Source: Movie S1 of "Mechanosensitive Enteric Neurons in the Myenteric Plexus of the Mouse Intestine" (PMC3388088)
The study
The authors deform myenteric ganglia in freshly dissected ileum and distal colon of adult male C57Bl/6 mice, by injecting small volumes of Krebs solution into the ganglion or by probing with a fine hair, and record neuronal activity with a fast camera and a voltage-sensitive dye.

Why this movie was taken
It illustrates the volume-injection stimulus and the optical recording together. One ganglion (greyscale) is stained with Di-8-ANEPPS, which inserts into the outer membrane, so cell outlines are visible; its fluorescence changes follow membrane potential. Red flashes are the colour-coded action potential signal; one neuron can cover several pixels. Red arrows mark two neurons, and the traces at left are their recordings. The line at the top marks the dynamic (yellow) and sustained (green) deformation phases. Slow motion; the original lasts 1.3 s. Camera 80×80 pixels, sampling at 1 kHz; no scale bar or clock. The caption does not name the gut region; the text cites the movie in its ileum section.

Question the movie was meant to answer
How does the ganglion change shape during the injection, and do its neurons fire, where and when relative to the deformation?

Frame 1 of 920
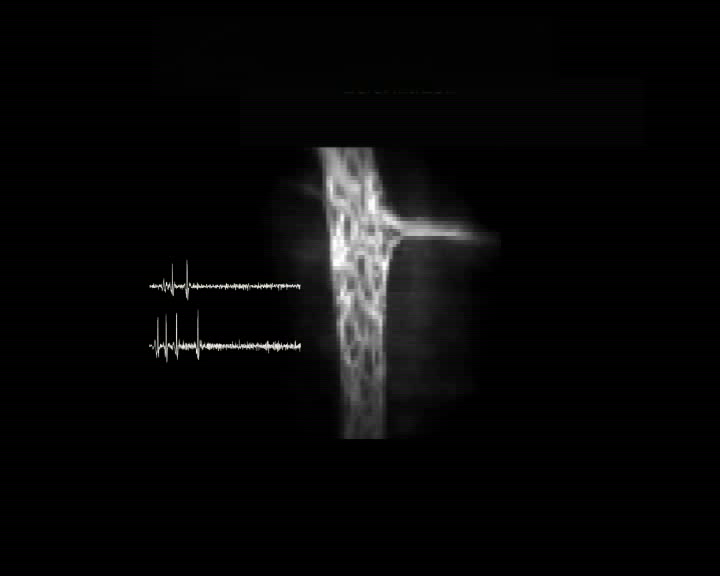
This is a myenteric ganglion, a small cluster of neurons and glia that lies between the circular and longitudinal muscle layers of the gut wall. Di-8-ANEPPS sits in the outer membranes, so the cell bodies appear as dark ovals with bright rims, packed along an elongated ganglion. A stained strand leaves one flank through a tapered junction and is probably an interganglionic nerve bundle carrying axons to neighbouring ganglia.

In life, muscle contraction and passing contents squeeze and stretch these ganglia. Work in other preparations shows that some enteric neurons respond directly to such deformation, which probably opens mechanosensitive channels and depolarises the membrane to spike threshold. Injecting Krebs solution into the ganglion tests this by distending it from within, separating responses to changing shape from responses to held shape.

At this moment the ganglion appears undeformed, with smooth, nearly parallel borders, and no action potential signal is marked on any cell. The two traces already display the whole recording, so they preview the answer rather than current activity: one neuron fires two clear spikes and the other four, all in the early part, followed by a flat baseline. How that burst lines up with the deformation phases remains to be seen.

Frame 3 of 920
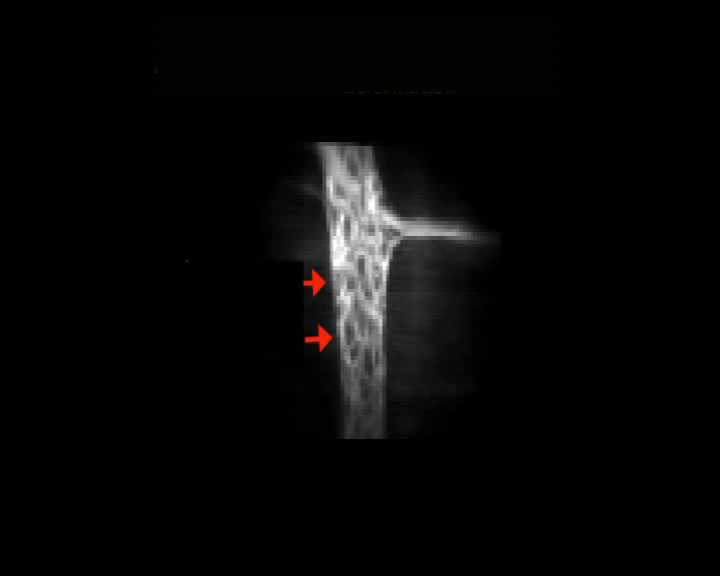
The ganglion is still at rest: its borders, cell outlines and the junction with the nerve bundle have not moved, and no neuron shows a marked action potential. The injection has therefore not visibly distended it yet, and this serves as the undeformed reference.

What is new is where the two recorded neurons lie. The arrows point to cell bodies on the flank opposite the nerve bundle, less than two cell lengths apart, and their traces have been cleared, probably to be redrawn in step with the recording.

Being so close, the two cells will probably experience similar, though not identical, strain. Yet the previewed spikes differed in number and did not coincide. If those traces belong to these cells, that argues against a movement artefact striking both at once, and suggests each neuron reaches threshold separately, through its own mechanosensitivity or its own synaptic input.

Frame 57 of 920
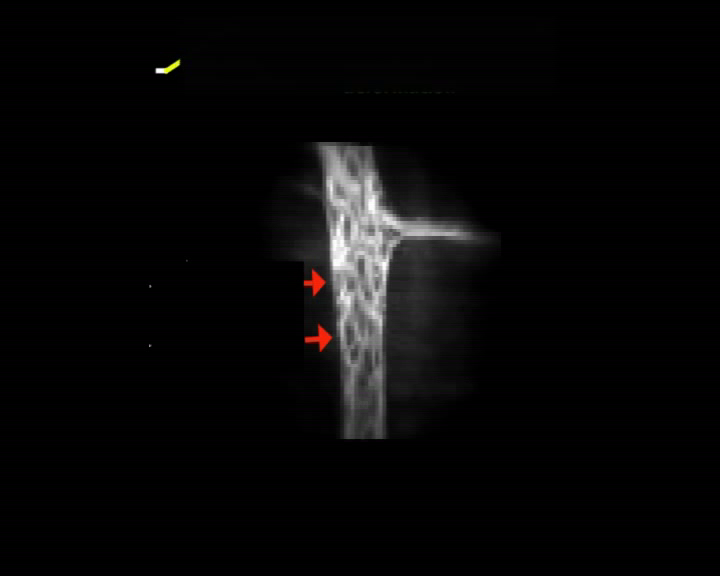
A deformation front has entered the ganglion at the end farthest from the nerve bundle and is advancing toward the recorded neurons. It first appears roughly 20 ms after the deformation marker starts to rise, if playback is even over the 1.3 s, and covers about two cell lengths in the next 20 to 25 ms, reaching just short of the lower neuron. The front is arched, with its centre ahead of its edges, and behind it the earlier cell outlines are replaced by blurred, shifted ones. This probably is injected Krebs solution spreading inside the ganglion and lifting or pushing cells aside, partly out of the focal plane, from an injection point beyond the far end.

Ahead of the front, both recorded neurons and the nerve-bundle junction keep their shape, so strain reaches neighbouring cells one after another instead of all at once. The borders hardly widen. No neuron shows a marked action potential, which fits cells that have not yet been loaded. The two traces have only begun to be drawn.

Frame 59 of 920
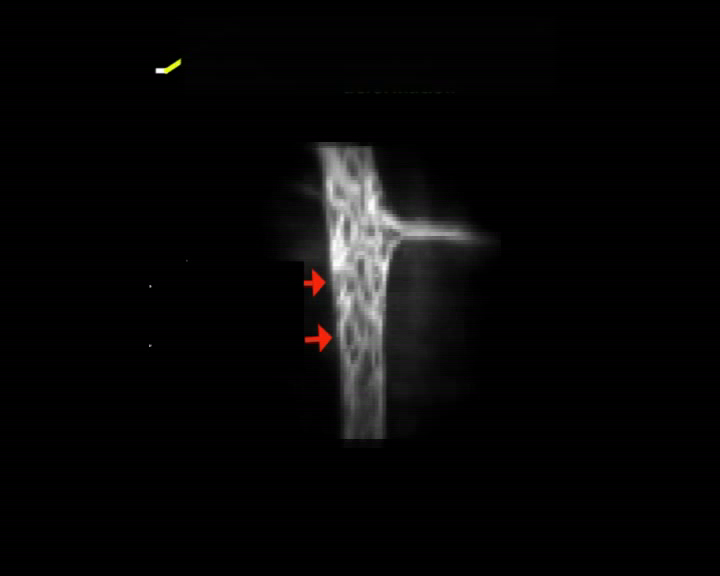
The front lies at the near edge of the lower recorded neuron, less than a cell length away, and has moved on only slightly. Behind it, toward the far end, the cell outlines are already blurred and rearranged; ahead of it, both recorded neurons are still recognisably in their resting arrangement. The deformation is therefore local and travelling, though it hardly displaces the borders. A small change over the whole picture here is a refresh of the movie's encoding, not strain.

No action potential is marked, and neither trace has advanced noticeably. If the movie spreads the 1.3 s recording evenly, this interval covers only about 3 ms, roughly the length of one or two neuronal spikes. The silence therefore says little about mechanosensitivity: the strain has probably not yet reached these cell bodies, although processes lying nearer the far end could already be loaded, and any depolarisation below threshold would not be marked.

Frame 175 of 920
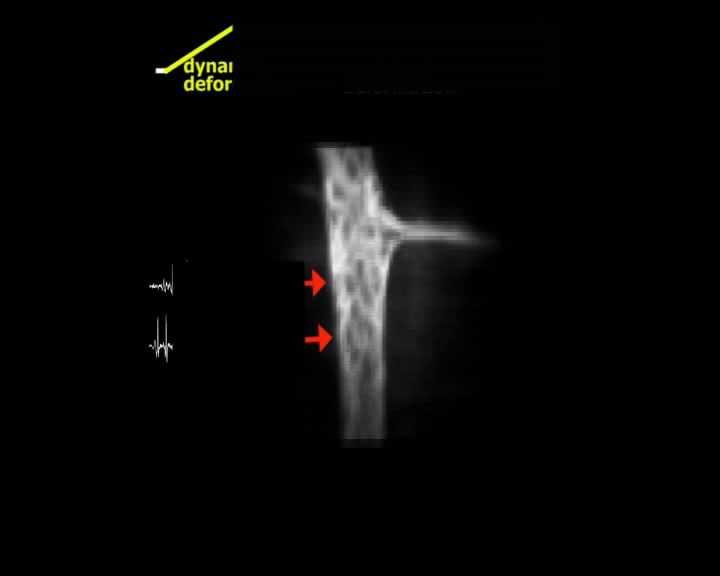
The front sweeps past both recorded neurons and on to the nerve-bundle junction, and both begin to fire. It crosses the lower neuron first, and that cell's first marked action potential appears as it arrives, roughly 65 ms after the marker began to rise if playback is even. It crosses the upper neuron about 30 ms later. The lower cell's second spike follows its first by about 70 ms, and the upper cell's first comes about 50 ms after that, some 85 ms after the front passed it. The marks give this timing; the traces are drawn tens of milliseconds late here.

Staining brightens at the front, then outlines behind it blur, probably because cells shift in depth, while the borders barely widen.

The early small wobbles in the upper trace fall soon after the front passes, so movement could cause them as well as subthreshold depolarisation. Movement may also contribute to the lower cell's first signal, but not readily to later spikes in tissue the front has left. Stretch probably opens mechanosensitive channels; synaptic drive, including from the lower cell, remains possible.

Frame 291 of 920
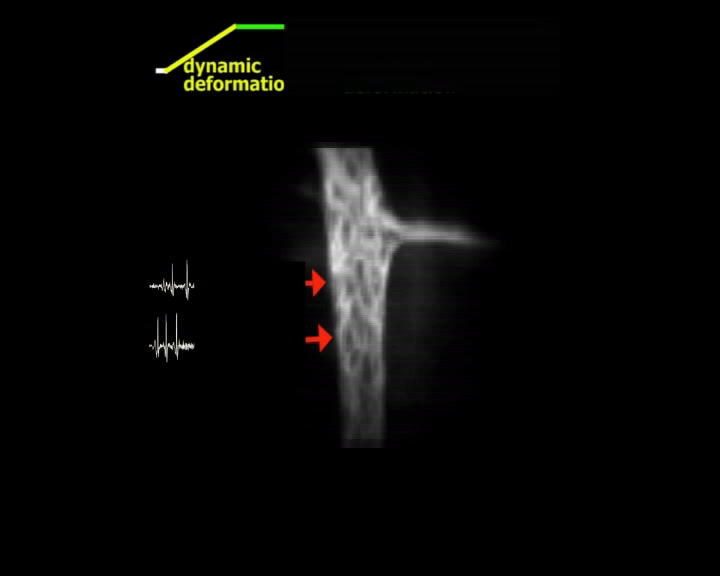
The ganglion passes from the dynamic into the sustained phase, and firing outlasts the change. The lower neuron's third spike falls right at the transition, about 90 ms after its second, although its trace is drawn slightly later. The upper fires its second roughly 85 ms into the hold, if playback is even, so a spike does not require the marked ramp to be under way. The lower neuron's spacing has lengthened from about 70 to 90 ms, and it is then silent for about 150 ms. The fourth spike I counted in the preview has not appeared.

The travelling front has left the junction and no second one follows. Blurred outlines start to regain contrast late in the interval and the staining dims a little, which fits settling or refocusing better than further distension, so the tissue is not perfectly still at the start of the hold. Spacing that lengthens under a held shape looks like adaptation, probably from mechanosensitive channel inactivation, potassium currents that dampen excitability, or viscoelastic relaxation of stress on the membranes. Fading synaptic drive could look the same, and the marker's alignment is only approximate.

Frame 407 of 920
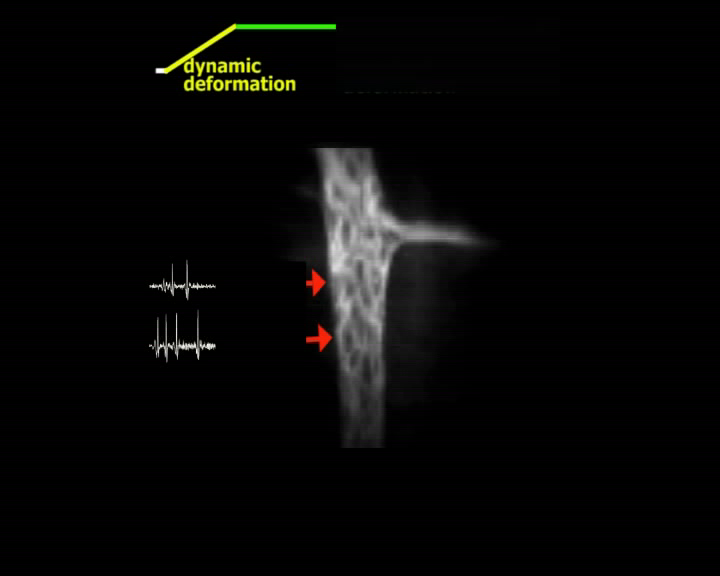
The lower neuron fires its fourth spike about 180 ms into the sustained phase, if playback is even, and no further spike follows in either cell. Its intervals now run about 70, 90 and 180 ms, a progressive lengthening that supports adaptation over an abrupt stop.

The action potential signal is confined to that neuron's cell body, while the upper neuron stays flat. A fainter mark on the lower cell later has no matching spike, so it is probably a small subthreshold or noise fluctuation.

The ganglion's borders hardly move, and no front accompanies this spike. Cell outlines do go on sharpening gradually while the staining dims, so slow settling, refocusing or bleaching may be continuing, although blending between frames in the movie could smooth such changes. Probably a decaying mechanosensitive current takes longer to reach threshold each time, perhaps opposed by growing potassium conductance. Waning synaptic drive remains possible, though the upper neuron's silence argues against strong input shared by both.

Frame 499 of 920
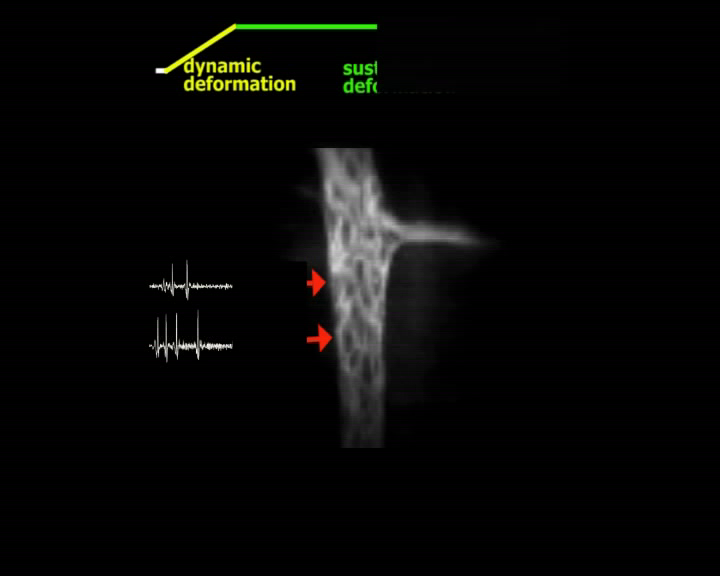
Both neurons stay silent through this interval while the ganglion remains in the sustained phase, so held deformation alone is no longer driving them to threshold. Their traces advance as flat baselines with only small fluctuations, and one tiny, brief mark on the lower cell has no matching spike. If playback is even, the lower cell has now been quiet for about 270 ms, well beyond its longest interval of 180 ms, and the upper for about 360 ms. The preview shows no later spikes in either.

The borders hardly move and the cell outlines keep sharpening slightly as the staining dims. This could be slow settling or refocusing, so some unloading of the cells is possible, and membrane tension is not seen. The silence supports a rapidly adapting response: mechanosensitive current has probably inactivated, or potassium conductance now outweighs it. Viscoelastic relaxation could also unload the membranes, and loss of synaptic drive is not excluded. The cells' remaining excitability is untested, as no second stimulus is given here.

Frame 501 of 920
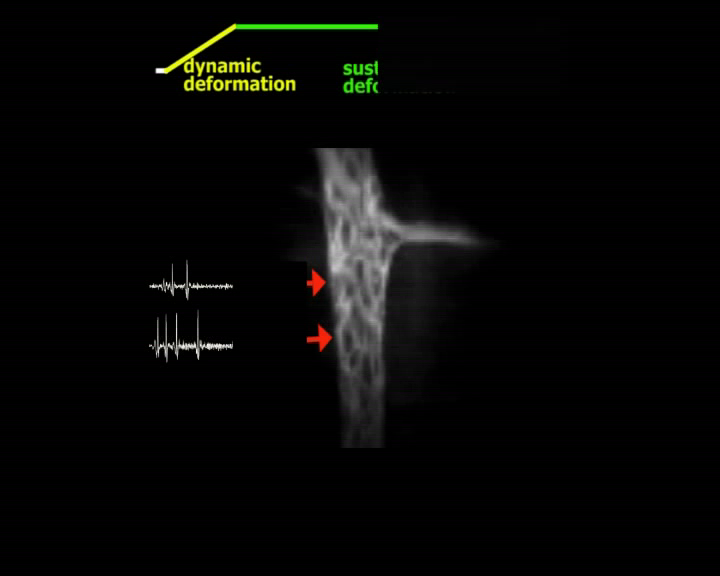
Neither recorded neuron fires here: both stay silent under the held deformation, their traces extending by only a sliver of flat baseline. No action potential is marked on any cell, and the borders, cell outlines and nerve-bundle junction essentially keep their positions. The whole picture, including tissue beside the ganglion, darkens by about a tenth in one step, which is a refresh of the movie's encoding and not a change in membrane potential.

If playback is even, this interval lasts only about 3 ms, roughly the length of one or two spikes, so it adds almost nothing to the case for adaptation. It does fit a membrane potential that is staying below threshold, with no sign of a depolarisation building toward another spike. It cannot tell whether mechanosensitive current has inactivated, potassium conductance is holding the cells down, stress on the membranes has relaxed, or synaptic drive has ended.

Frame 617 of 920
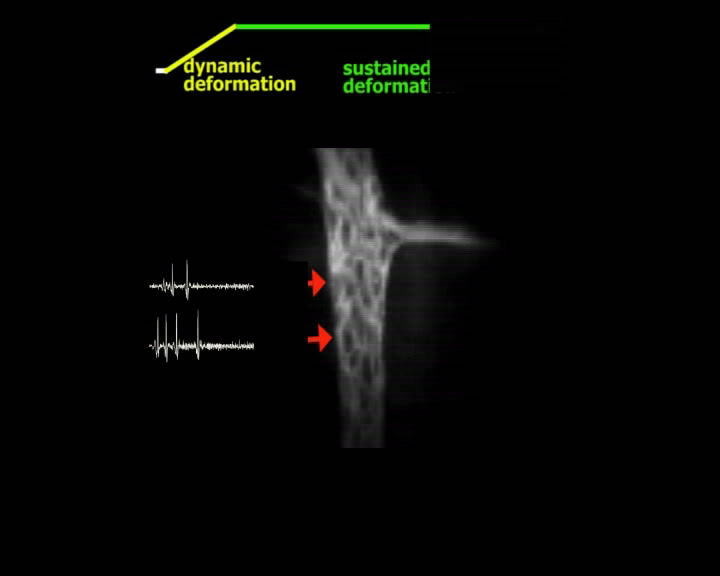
Both neurons stay silent while the ganglion remains in the sustained phase, so their response to this injection looks phasic: a short burst around the shape change, without tonic firing that encodes the held deformation. If playback is even, this interval adds about 165 ms. The lower cell has now been quiet for roughly 435 ms, longer than its whole four-spike burst of about 340 ms, and the upper for about 525 ms. Even another doubling of the lower cell's last interval would have brought a spike by now, so it has probably fallen below threshold rather than just slowed further.

Small bumps on the lower trace, and one tiny, brief mark on that cell, come without a spike and are probably noise. The membrane staining persists, though dimmer than at rest, making complete signal loss an unlikely reason for the silence. The ganglion picture is almost unchanging here, without even the flicker expected of a live camera image, so it cannot show whether slow relaxation continues, and the candidate mechanisms remain unresolved.

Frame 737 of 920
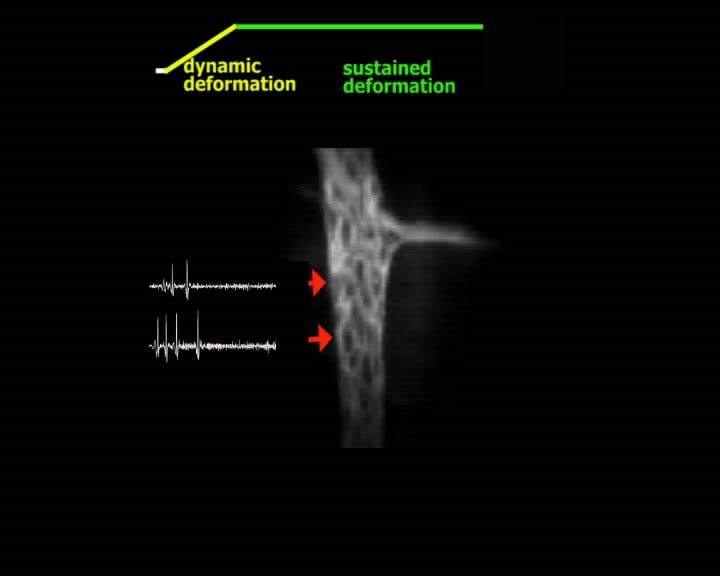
The two neurons remain below threshold while the ganglion stays in the sustained phase, and no other cell shows a marked action potential either, so the hold recruits no late responders among the cells in view. If playback is even, this adds about 170 ms of silence, bringing the lower cell to roughly 600 ms and the upper to nearly 700 ms.

The lower neuron's baseline looks slightly rougher toward the end, but these fluctuations are far smaller than its earlier spikes and carry no marked signal, so they are probably noise; a spike of the original size would stand out. The greyscale picture of the ganglion is now exactly repeated, so its stillness is not evidence for or against renewed strain or recoil.

The longer quiet strengthens the case for a rapidly adapting response over a pause between bursts. It does not separate channel inactivation, potassium conductance, stress relaxation or loss of synaptic drive, and two traced cells cannot speak for every neuron type in the ganglion.

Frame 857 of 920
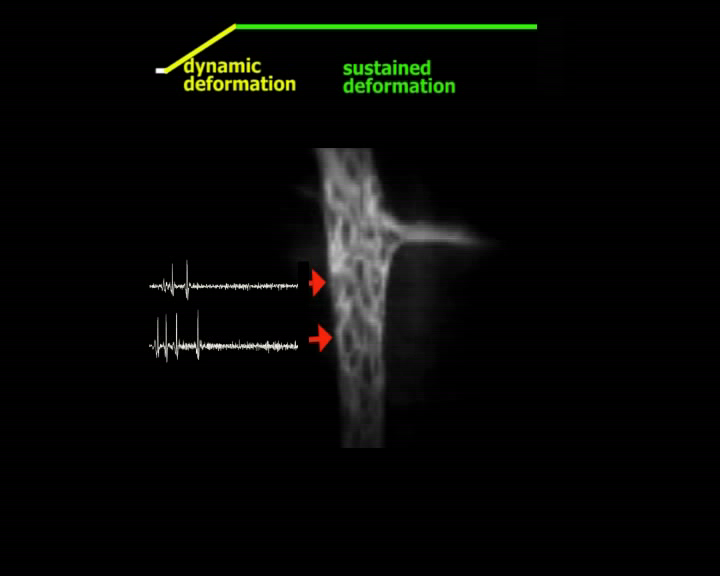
Both neurons remain below threshold under the held deformation, and no other cell shows a marked action potential. If playback is even, this adds about 170 ms, so roughly 0.95 s of hold has passed and all six spikes lie in the deformation ramp or the first 180 ms or so of the hold. The slight roughness on the lower neuron's baseline comes and goes without building into a spike, which supports reading it as noise.

The ganglion picture is still a repeated image, so release of the strain cannot be judged from it; only the marker says the deformation is held. In other enteric preparations some mechanosensitive neurons keep firing during a held stimulus [PMC4602087]; these two do not, at least on this time scale. They would therefore probably report the onset of a squeeze or stretch better than its duration. What silences them is still unresolved, and only release or a second injection would show whether they can respond again.

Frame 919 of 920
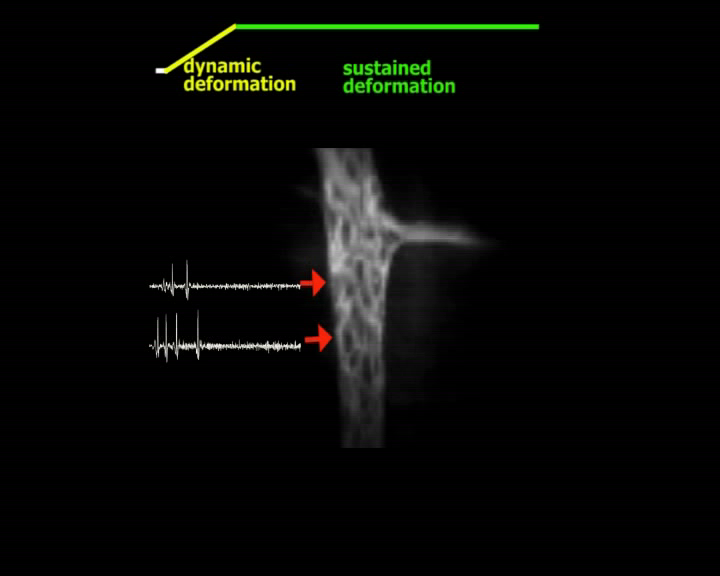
Both neurons end the recording silent under held deformation, their completed traces showing no further spike. Faint, tiny marks appear twice on the lower cell body but have no matching spike, so they are probably subthreshold fluctuation or noise. If playback is even, this interval adds about 90 ms; the drawn traces finish earlier, but the spacing of the marks shows that they span almost the whole movie.

The ganglion picture is repeated, so late release or recoil cannot be judged. Overall, six spikes cluster around the ramp and early hold, the first as the deformation front reached the lower cell, then both cells are quiet for about 0.85 to 0.95 s. That supports rapidly adapting neurons that signal the onset of deformation. In guinea pig ileum such neurons still responded with synaptic transmission blocked [PMC4569744], so direct mechanosensitivity is likely here, but it is unproven because synaptic drive was not excluded in this movie, and the cause of adaptation remains open.

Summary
Myenteric neurons lie between muscle layers that squeeze and stretch them. Here, Krebs solution injected into a ganglion imposes that strain. Assuming even playback over 1.3 s, the dynamic phase lasts about 0.22 s. A deformation front, probably the injected fluid, enters at the end farthest from the nerve bundle about 20 ms into it, arched with its centre leading. It sweeps along the ganglion, crossing the lower neuron, then the upper one about 30 ms later, then the nerve-bundle junction. Cell outlines brighten at the front, then blur and shift behind it, while the borders hardly widen. The lower neuron's first spike is marked as the front arrives; it fires again about 70 ms later, and its third spike falls right at the end of the ramp. The upper fires first about 85 ms after the front passed it, still in the ramp. During the hold, the upper fires again at about 85 ms and the lower fires last at about 180 ms. Both then stay silent for about 0.85 to 0.95 s. Stretch probably opens mechanosensitive channels, and inactivation, potassium conductance or stress relaxation then ends firing. Synaptic drive is not excluded. The pattern fits rapidly adapting neurons that report the onset of deformation.

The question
The ganglion changes shape as a travelling internal rearrangement, not as visible swelling: the front can be followed from the far end at about frame 41, past the lower neuron near frame 73 and the upper near frame 95, to the junction by about frames 141 to 157. Outlines then regain contrast slowly into the hold. How much cells moved in depth is not visible, and from about frame 617 the greyscale picture is exactly repeated, so late recovery or release cannot be judged. The two neurons clearly fire, four and two spikes (marks near frames 71, 121, 184 and 310 for the lower, 156 and 244 for the upper), then stay silent through frame 919. Spiking therefore accompanies changing shape and briefly outlasts it, but is not maintained. The marks, not the progressively drawn traces, give the timing; the third lower spike lies too close to the transition to assign to one phase. Direct mechanosensitivity is not shown here, although in guinea pig ileum rapidly adapting neurons responded despite synaptic blockade [PMC4569744].

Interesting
1. The lower neuron's intervals lengthen, about 70, 90 and 180 ms, before it stops. This could mean decaying mechanosensitive current or growing potassium conductance. The trend is fairly certain, but it rests on one burst. Repeated injections at different ramp speeds, with potassium channel blockers, would test it.

2. The lower neuron fires as the front reaches it, but the upper waits about 85 ms, showing only small deflections soon after the front passes. The delay could mean a higher threshold, strain reaching a more distant neurite, or synaptic input from the lower cell. The deflections could be subthreshold depolarisation or membrane movement. The delay is fairly certain, its cause is not. Low calcium with high magnesium, or hexamethonium for nicotinic input, would separate synaptic from direct drive; injecting from the opposite end would show whether the firing order follows the front.

3. The front crosses many cell outlines, yet only two cells show marked spikes. That makes uneven arrival of strain a weaker explanation and favours mechanosensitivity in a subset, though its local size may still vary. My confidence is low to moderate, because some outlines may be glia and weak signals may go unmarked. Mapping local strain, injecting at several sites and staining afterwards for neuronal subtype would distinguish these.

